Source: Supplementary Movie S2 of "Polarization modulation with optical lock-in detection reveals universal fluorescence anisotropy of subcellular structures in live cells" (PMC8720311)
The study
The authors develop OLID-SDOM, a fluorescence microscopy method. The polarization of the excitation light is rotated, the signal that follows this rotation is extracted (optical lock-in detection), and the images are then deconvolved to give a super-resolution image and, separately, dipole orientation maps. They try it on several structures in cells.

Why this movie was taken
It applies the method to living cultured hippocampal neurons (species not stated) stained with DiI, a lipophilic membrane dye. No genetic change or drug treatment is described. It is a single panel in greyscale, showing the reconstructed OLID-SDOM intensity; brighter means more DiI signal. No orientation arrows or colours are shown in the frames seen. The field contains dendrites and their dendritic spines. There are 30 frames; the printed clock runs from 0 to 29 s, about 1 s per frame. Scale bar 5 µm. A companion movie is the conventional wide-field version.

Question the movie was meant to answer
What do the dendrites and spines of live neurons look like with this method, and what, if anything, happens to their shape and size over about half a minute?

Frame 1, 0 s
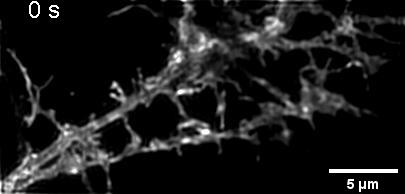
These hippocampal neurons receive most of their excitatory input on dendrites, whose plasma membrane is drawn out into filopodia and spines. In other work, actin assembly pushes such protrusions out. Filopodia-like ones in cultured hippocampal neurons extend and retract even more often when myosin IIB is knocked down, so their turnover probably rests on actin assembly and disassembly, while myosin contraction compacts spine heads (PMC3162601). DiI dissolves into lipid bilayers, so it outlines these membranes but reports neither actin nor synapses. With no stimulus described, the half minute ahead tests how much the protrusions remodel spontaneously.

At the start, a thick dendrite carries side protrusions of mixed form: a forked one ending in two bright heads, short stubs, and long, headless, branching threads resembling filopodia. Slender processes link it to a thinner neighbouring neurite; without an axonal or synaptic marker, they could be filopodia, fine branches or crossing axons. Parts of the shaft are brighter at the edges than the core, as expected of a membrane tube. Broad, web-like expansions and the many thin protrusions probably indicate a still-developing arbor. The brightest spots may be stacked or folded membrane, or DiI taken up into endosomes, but brightness here also depends on how well aligned the dye molecules are. Motion cannot be judged yet.

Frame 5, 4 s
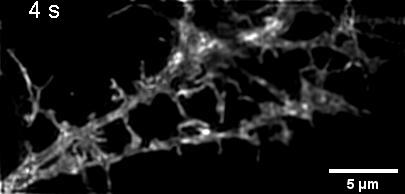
The neuron is remodelling individual protrusions within seconds while its dendritic framework holds still. The long branching filopodium-like thread beside the dendrite and the main shafts keep their positions, so whole-field drift cannot explain the local changes.

On the thick dendrite's outer side, a slender protrusion lengthens by roughly half a micrometre, while the nearby forked spine keeps both of its heads but changes their form: the upper limb narrows and pushes out a pointed tip as the lower head stays rounded. Between the two neurites, a bright, straight process bends into a compact hook by 2–3 s, then loses its brightest part by 4 s. A neighbouring process, whose tip all but touches the thinner neurite until 3 s, draws back by about 0.35 µm at 4 s and opens a gap.

Growth beside bending and withdrawal suggests that each protrusion is controlled locally. Actin assembly probably pushes some tips out while filament disassembly lets others shorten, but DiI shows only the membrane. Tilting out of focus could also shorten or dim a tip.

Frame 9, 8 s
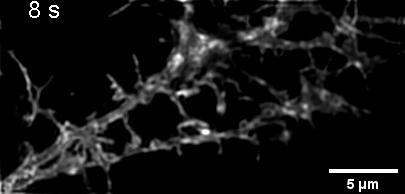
The neuron keeps turning over its fine protrusions in opposite directions while the shafts, and even the long branching thread, hold their places. Between the neurites, the process that had begun to draw back keeps withdrawing: its thin tip shortens by about 0.65 µm over 4 s, at a nearly steady pace, back to the swelling, which ends as a rounded bulb. Actin loss at the tip probably lets membrane return to the swelling, so the bulb need not be a synaptic spine head.

At the same time a blunt finger on the thick dendrite's inner side grows by about half a micrometre toward the thinner neurite, so advance and withdrawal run side by side in the same space.

On the outer side, the slender protrusion dims at 5 s but is not lost; it lengthens by about half a micrometre and leans over by 8 s. The neighbouring forked spine stretches its upper limb into a straight spike while the lower limb folds into a thicker base.

The bright hook's dimming at 4 s was temporary, since it brightens again at 5 s; by 8 s it looks detached from the adjoining process, tentatively a lost contact.

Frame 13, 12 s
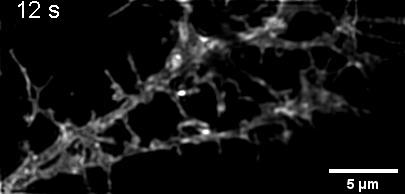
The neuron lets the same protrusions switch direction within seconds. Between the neurites, the process that had withdrawn to a rounded bulb stays blunt through 10 s, then puts out a narrow tip of about a fifth of a micrometre by 11 s and keeps it at 12 s. Its withdrawal was therefore not committed removal. The bulb probably acts as a growth site where actin assembly resumed, though a tip returning to focus could look similar. This does not decide whether the bulb is a spine head, since headed spines in hippocampal cultures can also bear thin outgrowths (PMC3162601).

The finger growing from the thick dendrite's inner side nearly pauses, holding within about 0.1 µm. On the outer side, the straightened spike gains about a third of a micrometre in steady steps, consistent with actin-driven extension. Its slender neighbour leans further with little length change.

The bright hook condenses by 10 s into a compact spot at one end, with a dimmer stalk remaining. Its membrane may be curling or turning end-on, but a change in DiI orientation could also alter this signal. The long branching thread and main shafts still hold their places.

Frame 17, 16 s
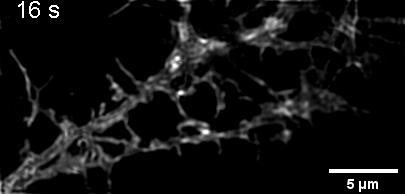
The neuron bridges two neurites. The blunt finger from the thick dendrite sits roughly two-thirds of a micrometre short of the neighbouring neurite at 12 s. A small projection appears on the neighbour's side by 14 s, only a narrow gap remains at 15 s, and the membrane outline is continuous at 16 s. Approach from both sides suggests local actin-driven outgrowth that ends in contact. DiI cannot distinguish touching from fusion or show a synapse.

In the same space, the bulb of the previously withdrawn process begins to lose its round form at 16 s as its new tip leans away.

On the dendrite's outer side, a new protrusion emerges faintly at 14 s and reaches just under a micrometre by 16 s, beside an older stub that barely lengthens. The spike that was extending now reverses, losing about 0.45 µm as its tip bends.

Its slender neighbour swings between 13 and 15 s. The doubled outline at 14 s probably records movement during one reconstruction, strengthening the case for swinging. The main shafts stay put.

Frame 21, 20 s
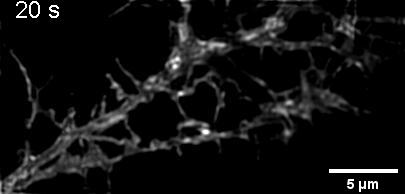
The thick dendrite turns a broad mound of membrane into a discrete protrusion. Its outer edge sharpens by 18 s, then by 20 s stands about half a micrometre higher, with a bright tip over two diverging legs. The darker space between them could be cytoplasm outlined by DiI, or a gap between two roots. Local actin assembly probably drew the mound out, but its tip cannot be called a spine head without a synaptic marker.

Farther along the same side, the protrusion that emerged at 14 s extends a narrow tip by about 0.55 µm, mostly from 17 s onward, as fast filopodial actin growth would; the older stub beside it lengthens less and leans toward it.

Between the neurites, the withdrawn process keeps changing from bulb to thread: its narrow tip advances while the swelling shrinks, as if some of its membrane were drawn into the thread.

Beneath the dendrite, a curled process becomes a short stub within one second, suggesting uncurling or tilting more than retraction. Nearby, separate finger-like ridges persist to 19 s, then merge into a sheet at 20 s. A thin lamella may have spread between them, although a focus shift could also hide the gaps.

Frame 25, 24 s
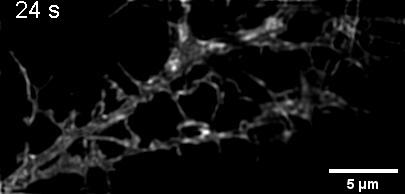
The neuron brings two neighbouring protrusions on the thick dendrite's outer side together into a small arch. The older stub, already leaning at 20 s, reaches the side of the newer protrusion by 21 s, and the outline stays joined through 24 s while the newer tip gains about 0.45 µm more. Actin-driven growth with bending probably made the contact, though DiI cannot tell touching or overlap from fusion. A bright spot appears at the newer protrusion's base by 23 s and persists, perhaps a membrane fold, a DiI-laden endosome or better-aligned dye.

Between the neurites, the bulb on the once-withdrawn process collapses to about half its 20 s signal or less and leaves a thin thread, so its swelling was lost within seconds.

The two-legged protrusion peaks around 22 s, then its tip narrows and drops by about 0.3 µm at 24 s, so it was not settling into a stable head. Farther along, the slender leaning protrusion starts to shorten, losing about 0.45 µm.

Beneath the dendrite, the sheet seen at 20 s breaks back into ridges as gaps open, making its lamella, if real, short-lived. The long thread stays anchored, and its foot, which had straightened from 18 s, hooks sideways again.

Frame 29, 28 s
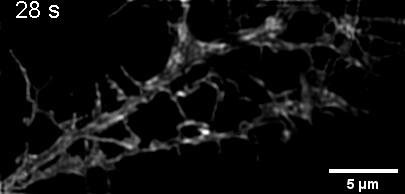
The neuron closes the small arch into one straight protrusion, so it did not settle into a lasting loop. The space between its limbs is still visible at 25 s, narrows at 26 s and is gone by 28 s, as the newer limb's root fades and the older limb's root remains beneath the spike. The tip ends about 0.45 µm higher than at 24 s. The limbs may have zipped together, or one root may have withdrawn or tilted out of focus, while actin assembly probably extended the tip. The bright spot at the arch's base fades by 28 s.

The two-legged protrusion regresses to a narrow spike, so the mound gave rise to a transient outgrowth; from 25 s a faint, beaded thread stretches from it toward the former arch. The slender leaning protrusion keeps shortening. At the dendrite's branch point, a two-lobed bright spot keeps its upper lobe but loses most of the lower one between 26 and 28 s, as a membrane fold or DiI-laden endosome moving or leaving focus would.

Between the neurites, the process beside a bright swelling broadens at 25–26 s, then thins, leaving the swelling compact. The shafts and slender links persist: over this half minute, remodelling is concentrated in the protrusions while the dendritic framework holds.

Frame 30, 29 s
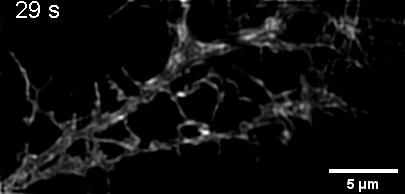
The neuron makes no clear new structural change in this last second. The shafts, the long branching thread and the links between the two neurites keep their positions, and the spike left by the arch stays straight at nearly the same length. The faint beaded thread from the two-legged protrusion now runs almost to the foot of that spike, a possible new contact that is too weak to call.

In the web-like expansions farther along the neurites, fine threads and a broad finger of membrane look patchy. Much the same patchiness was present at 27 s and eased at 28 s, so weak-signal reconstruction explains it better than retraction.

Over 29 s, then, the neuron holds its dendritic framework while individual protrusions extend, bend, withdraw and make brief or lasting apparent contacts. Local actin turnover probably drives this without a described stimulus, but DiI shows only the membrane, leaving both the motor and any synaptic role unproven.

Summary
Neuronal dendrites have a stable shaft bearing thin membrane protrusions that actin assembly extends and filament turnover probably withdraws; in hippocampal cultures, myosin IIB knockdown makes them extend and retract more often (PMC3162601). Here the DiI-labelled shafts and the long branching thread held their places for 29 s while individual protrusions changed. Between the neurites, a process withdrew by about 1 µm between 3 and 8 s, leaving a rounded bulb. It put out a new tip by 11 s, and the bulb then shrank from about 16 s to a thin thread by 24 s. A finger grew from the thick dendrite and met the neighbouring neurite by 16 s, and the link persisted to the end. On the thick dendrite's outer side, a forked protrusion drew one limb into a spike, which partly retracted after 14 s; a slender one grew, swung over at 13–15 s and shortened after 21 s; and a mound rose into a two-legged protrusion, peaked near 22 s and regressed. A protrusion born at 14 s was joined by an older, leaning stub into an arch by 21 s, which closed into one spike by 28 s. Local actin control probably explains these independent, reversible changes, but DiI shows only membrane.

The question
The movie answers this largely. It shows dendrites as membrane-outlined shafts bearing stubs, forked protrusions, filopodium-like threads and web-like expansions, and shows that many protrusions change length and shape within seconds while shafts stay put. Length changes were commonly a quarter to half a micrometre over a few seconds, up to about 1 µm in 5 s. The wide-field companion shows the same main withdrawal, bridging and bulb loss, so these are not reconstruction artefacts; there a thin process looks about 420 nm wide instead of about 235 nm, and the arch's gap is blurred. The authors title another companion movie, which shows the withdrawing process, a shrinking spine. Its spine identity is not confirmed here without a synaptic marker, and head volume cannot be measured. Overall signal halves by the end, and brightness depends on dye alignment as well as amount, so intensity is a weak guide to membrane. Focus shifts could mimic some changes.

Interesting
1. The link between neurites lasted at least 13 s, whereas the arch stayed open for about 5 s. Some contacts may be stabilised by adhesion. Confidence is high that the link persists, low that it is adhesive. Two membrane colours, an adhesion-protein reporter and volumetric imaging would test this.

2. Short stubs on the thinner neurite's outer side barely changed length, while protrusions on the thick dendrite remodelled. Maturity, synaptic contact, substrate attachment or neurite identity could differ. Confidence is high for the contrast in this field, low for its cause. MAP2, axonal and PSD-95 labels, with motility tracked across many cells, would test it.

3. The withdrawn process regrew from its bulb while the bulb itself shrank, suggesting a membrane reserve that is partly spent on the thread. The thread gained less signal than the bulb lost, so some membrane probably went back toward the parent process or left focus. Confidence is high for the change of shape, low for mechanism. Imaging actin alongside membrane in three dimensions, with and without latrunculin, would test it; varying light dose would check whether illumination provokes the motility.

